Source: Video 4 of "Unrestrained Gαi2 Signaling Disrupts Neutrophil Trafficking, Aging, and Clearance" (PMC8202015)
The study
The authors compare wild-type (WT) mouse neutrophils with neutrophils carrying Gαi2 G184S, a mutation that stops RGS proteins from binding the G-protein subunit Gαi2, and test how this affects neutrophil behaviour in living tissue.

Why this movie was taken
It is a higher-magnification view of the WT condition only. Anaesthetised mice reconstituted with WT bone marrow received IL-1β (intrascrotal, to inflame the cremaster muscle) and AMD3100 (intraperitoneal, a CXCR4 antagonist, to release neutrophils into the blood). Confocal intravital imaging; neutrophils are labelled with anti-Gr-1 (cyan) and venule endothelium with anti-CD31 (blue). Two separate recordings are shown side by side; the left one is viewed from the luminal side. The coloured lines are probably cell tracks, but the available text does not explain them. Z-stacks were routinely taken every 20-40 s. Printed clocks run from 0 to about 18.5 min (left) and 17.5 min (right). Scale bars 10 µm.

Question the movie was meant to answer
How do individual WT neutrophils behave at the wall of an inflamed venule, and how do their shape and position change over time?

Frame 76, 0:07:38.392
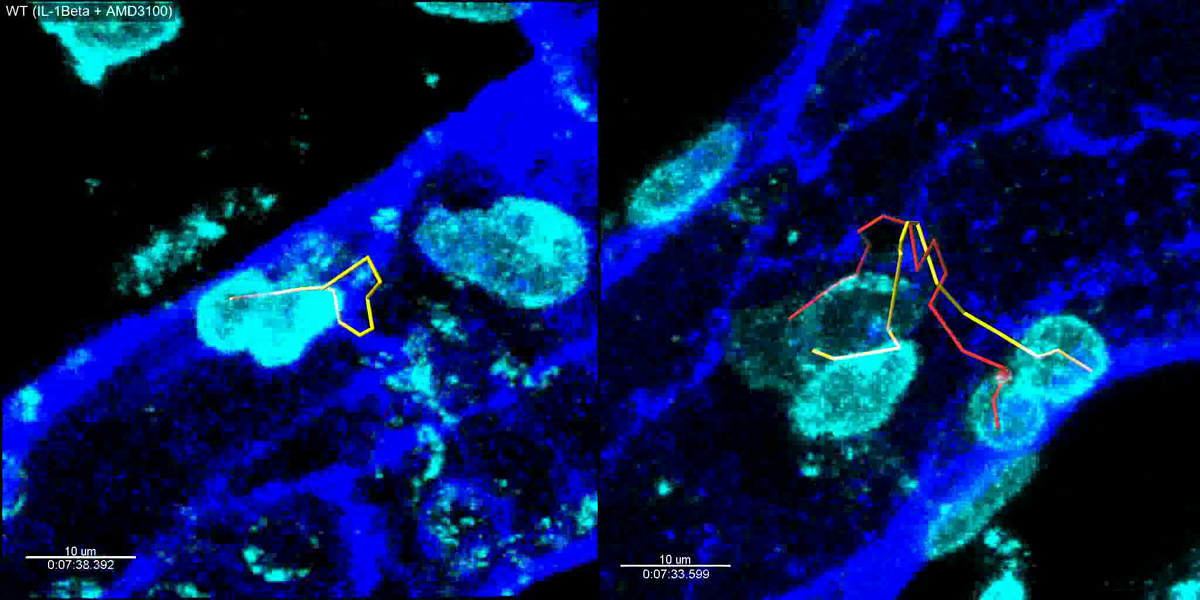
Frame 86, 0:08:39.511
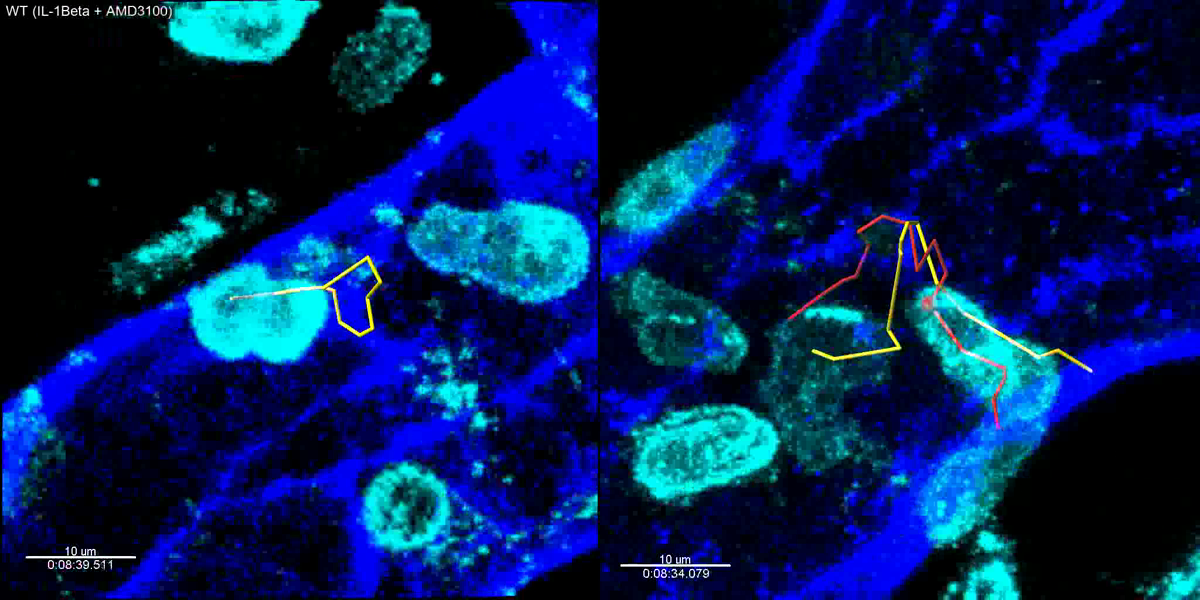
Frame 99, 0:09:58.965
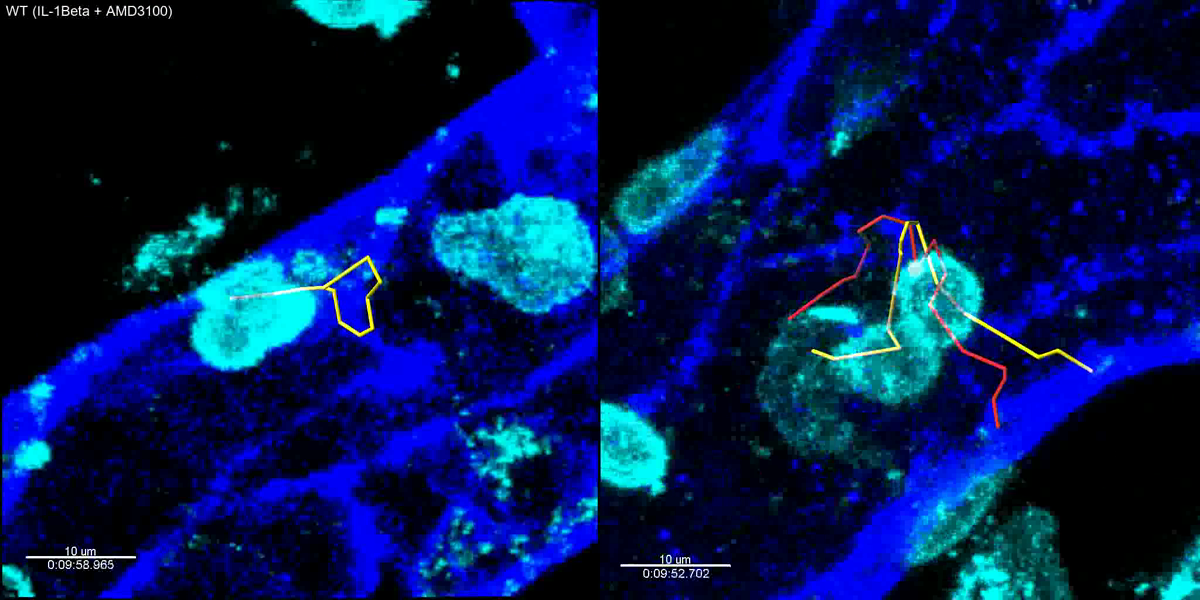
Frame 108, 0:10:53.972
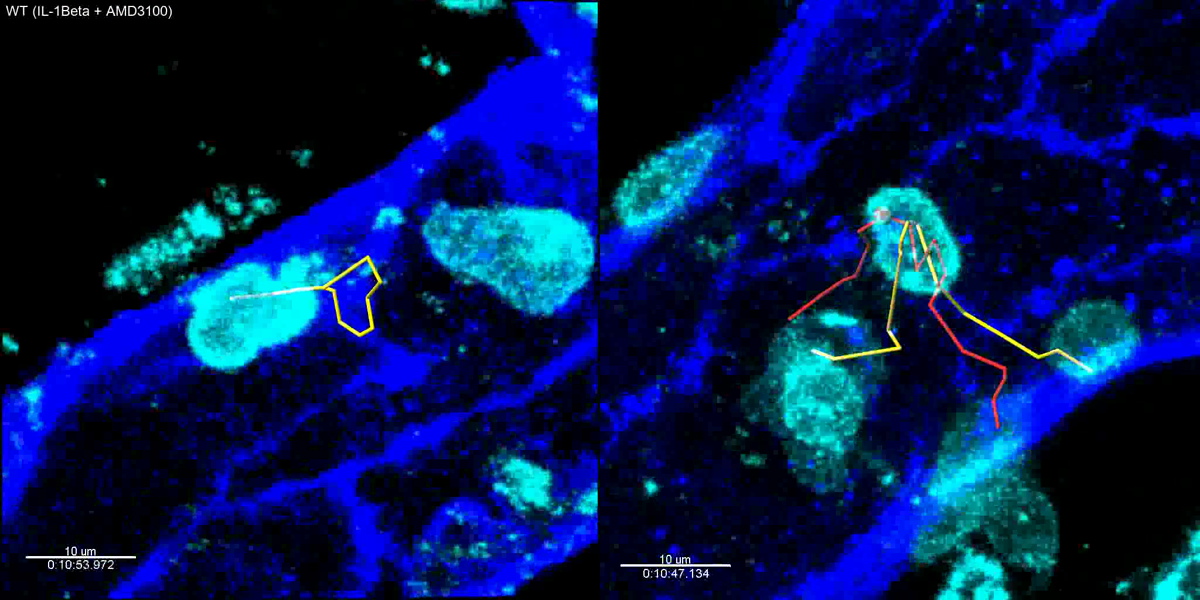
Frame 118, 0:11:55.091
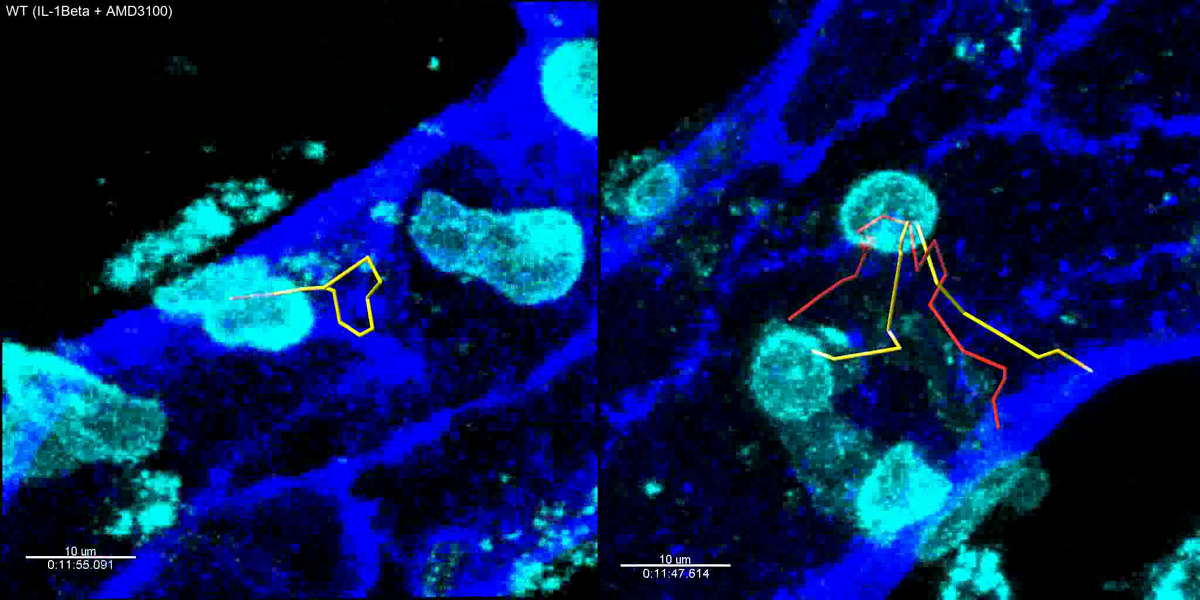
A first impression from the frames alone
Two successive neutrophils stall at the same place after crossing, each with a bright Gr-1 arc facing the entry junction. Seen: after the first probable crossing, a bright Gr-1 cap slides several micrometres from the junction and then stays beside a stationary CD31-rich spot from about 8:20 to 12:54, while the dim body swings around it. After the second crossing, the new cell settles over almost the same place, and from about 15:07 it carries a bright arc on the same side. The notes discuss only the first cap. Inference: the repeat favours a rear structure, such as antibody-clustered Gr-1 or an adherent uropod, and perhaps a shared holding point in the subendothelial space, over shed membrane from one cell.

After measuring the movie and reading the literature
Two neutrophils pause with bright rears beneath endothelium
In one recording, two white blood cells that crossed a vessel wall one after the other, through the same opening, each kept a bright patch on the trailing side and slowed in nearly the same place about 7 micrometres away, which fits a rear end that stays briefly stuck.

A neutrophil leaving a venule must pull its rear, the uropod, through the endothelium and release it from the layers below. In one recording, 2 of 2 wild-type neutrophils followed through one 'hot spot' pore keep a bright Gr-1 patch on the trailing side and slow in nearly the same place. Adhesion and depth cannot be tested: there are no z-views and no uropod, matrix or pericyte labels.

What is seen. While the first cell's dim body spreads under the endothelium, a bright knob stays in the junction. Between about 6:33 and 8:16 it slides inward and becomes a thin cap on the cell edge. After correction for 4 µm of tissue drift, the cap moves 2 µm or less from 8:16 to 11:17 while the body swings; it is last seen at 13:00. It is at least 3-7 times brighter than the adjacent body. The second cell repeats this: a knob at 13:24, then a broader arc on the pore-facing rim from 14:43 to 17:32, when the clock stops. The two arcs lie a median 0.9-1.3 µm apart, at most 3.8 µm. A CD31 spot beside them, the brightest of eight nearby, is fixed in tissue and present before the first cap, so it belongs to the wall.

What speaks against it. The first cap is lost under the second cell after 13:00, so it was not seen leaving with its owner. Another bright Gr-1 patch and several specks stay in place as cell 1 departs, so remnants do occur. An earlier cell in the same place has no cap. The second arc still creeps 3.7 µm in 2.8 min. The contact line between the cells is also bright, so edge-on membrane may add to arc 2.

What is inferred. The unbroken path from the last part to cross favours a trailing pole, and the authors picture Gr-1 at the WT uropod (Supplementary Figure 6C). Whether the labelling antibody helped sweep Gr-1 there is open. A special holding point is weak: two cells sharing one pore may simply share a path, or the second may have queued.

Elsewhere. One G184S crossing in Video 5 has a brighter rear that fades; Video 3 is too coarse, the left recording saturated.

Known work. PMC6456621 already describes shared entry and exit sites, a long subendothelial stay and a retained rear; PMC10431918 and PMC13694715 describe uropod release. What is left is one small example of where two rears came to rest.

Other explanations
1) Antibody-induced capping (bivalent RB6-8C5 IgG swept to the rear). Compatible with a uropod; not separable here; about 0.5 as a contributor. Against: an earlier cell in the same place has no cap, although its history before the movie is unknown.
2) Adherent membrane or fragment shed by cell 1. About 0.12 for cap 1. For: its departure with cell 1 is not seen, and other Gr-1 remnants stay in place. Against: it travels about 7 µm with the cell margin before pausing, nothing bright remains at its place outside cell 2's own arc and interior specks, and cell 2's arc arises from its own knob.
3) Edge-on membrane, fold or overlap. About 0.15 for arc 1; about 0.3 as a contributor to arc 2. For: the contact line of cells 1 and 2 is comparably bright at frames 138-147. Against: arc 2 is on a free edge, broader, and continuous with its knob.
4) Depth attenuation only. About 0.05. Against: cap and dim body are side by side below the pore; the earlier cell is evenly dim.
5) Queueing behind cell 1, as the cause of the second pause. About 0.35. For: cells are in contact from 13:49 to about 15:30. Against: cell 2 stays after cell 1 moves off (about 16-17:32).
6) Shared path from one pore, no special site. About 0.4 for the co-location. Two cells cannot exclude it.

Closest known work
Nearest: PMC6456621 (opened, passages): mouse cremaster; consecutive neutrophils use the same entry (hotspot I) and exit (hotspot II), stay more than 20 min beneath endothelium, and a trailing edge with active LFA-1 lags and is finally retracted. Same: shared entry, subendothelial pause, retained rear. Differs: integrin FRET, fMLP for the rear data. Left as new: Gr-1-rich rears of 2 cells resting about 1 µm apart, about 7 µm from one pore, near a tissue-fixed CD31 spot.
PMC10431918 (opened, passages): uropod of extravasating neutrophils at first trapped at the outer wall; neutrophil CD31 at the uropod drives detachment. Differs: Pecam1 mutants; the CD31 spot here is fixed in tissue, so not carried by the neutrophil.
PMC13694715 (opened, passages): WT neutrophils attach about 12 min to the exit site; Gpr84 loss prolongs it, with fragments deposited.
PMC9672103 (opened, passages): consecutive neutrophils share exit hotspots near mast cells.
PMC6303217 (opened, passages): subendothelial crawling on pericytes after crossing.
PMC2671458 (abstract only): flotillins and PSGL-1 gather at the neutrophil uropod.

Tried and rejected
Automatic global Gr-1 peak failed: it picked passing luminal cells; replaced by windowed, drift-corrected tracking with windows drawn by eye, checked at five thresholds and over longer intervals. The 0.1 µm mean separation was demoted because it depends on averaging over chosen frames; pairwise distances are about 1 µm. First drift script failed, rerun; upper-left registration failed in four late frames, so mainly the upper-right region was used, lightly smoothed by hand. The CD31 window jumped to a second spot in several late frames, not used. Rejected: CD31 spot carried by cell 1 (present before the cap and after the cell). Weakened but not excluded: shed fragment. Tried without result: following cap 1 after 13:00.

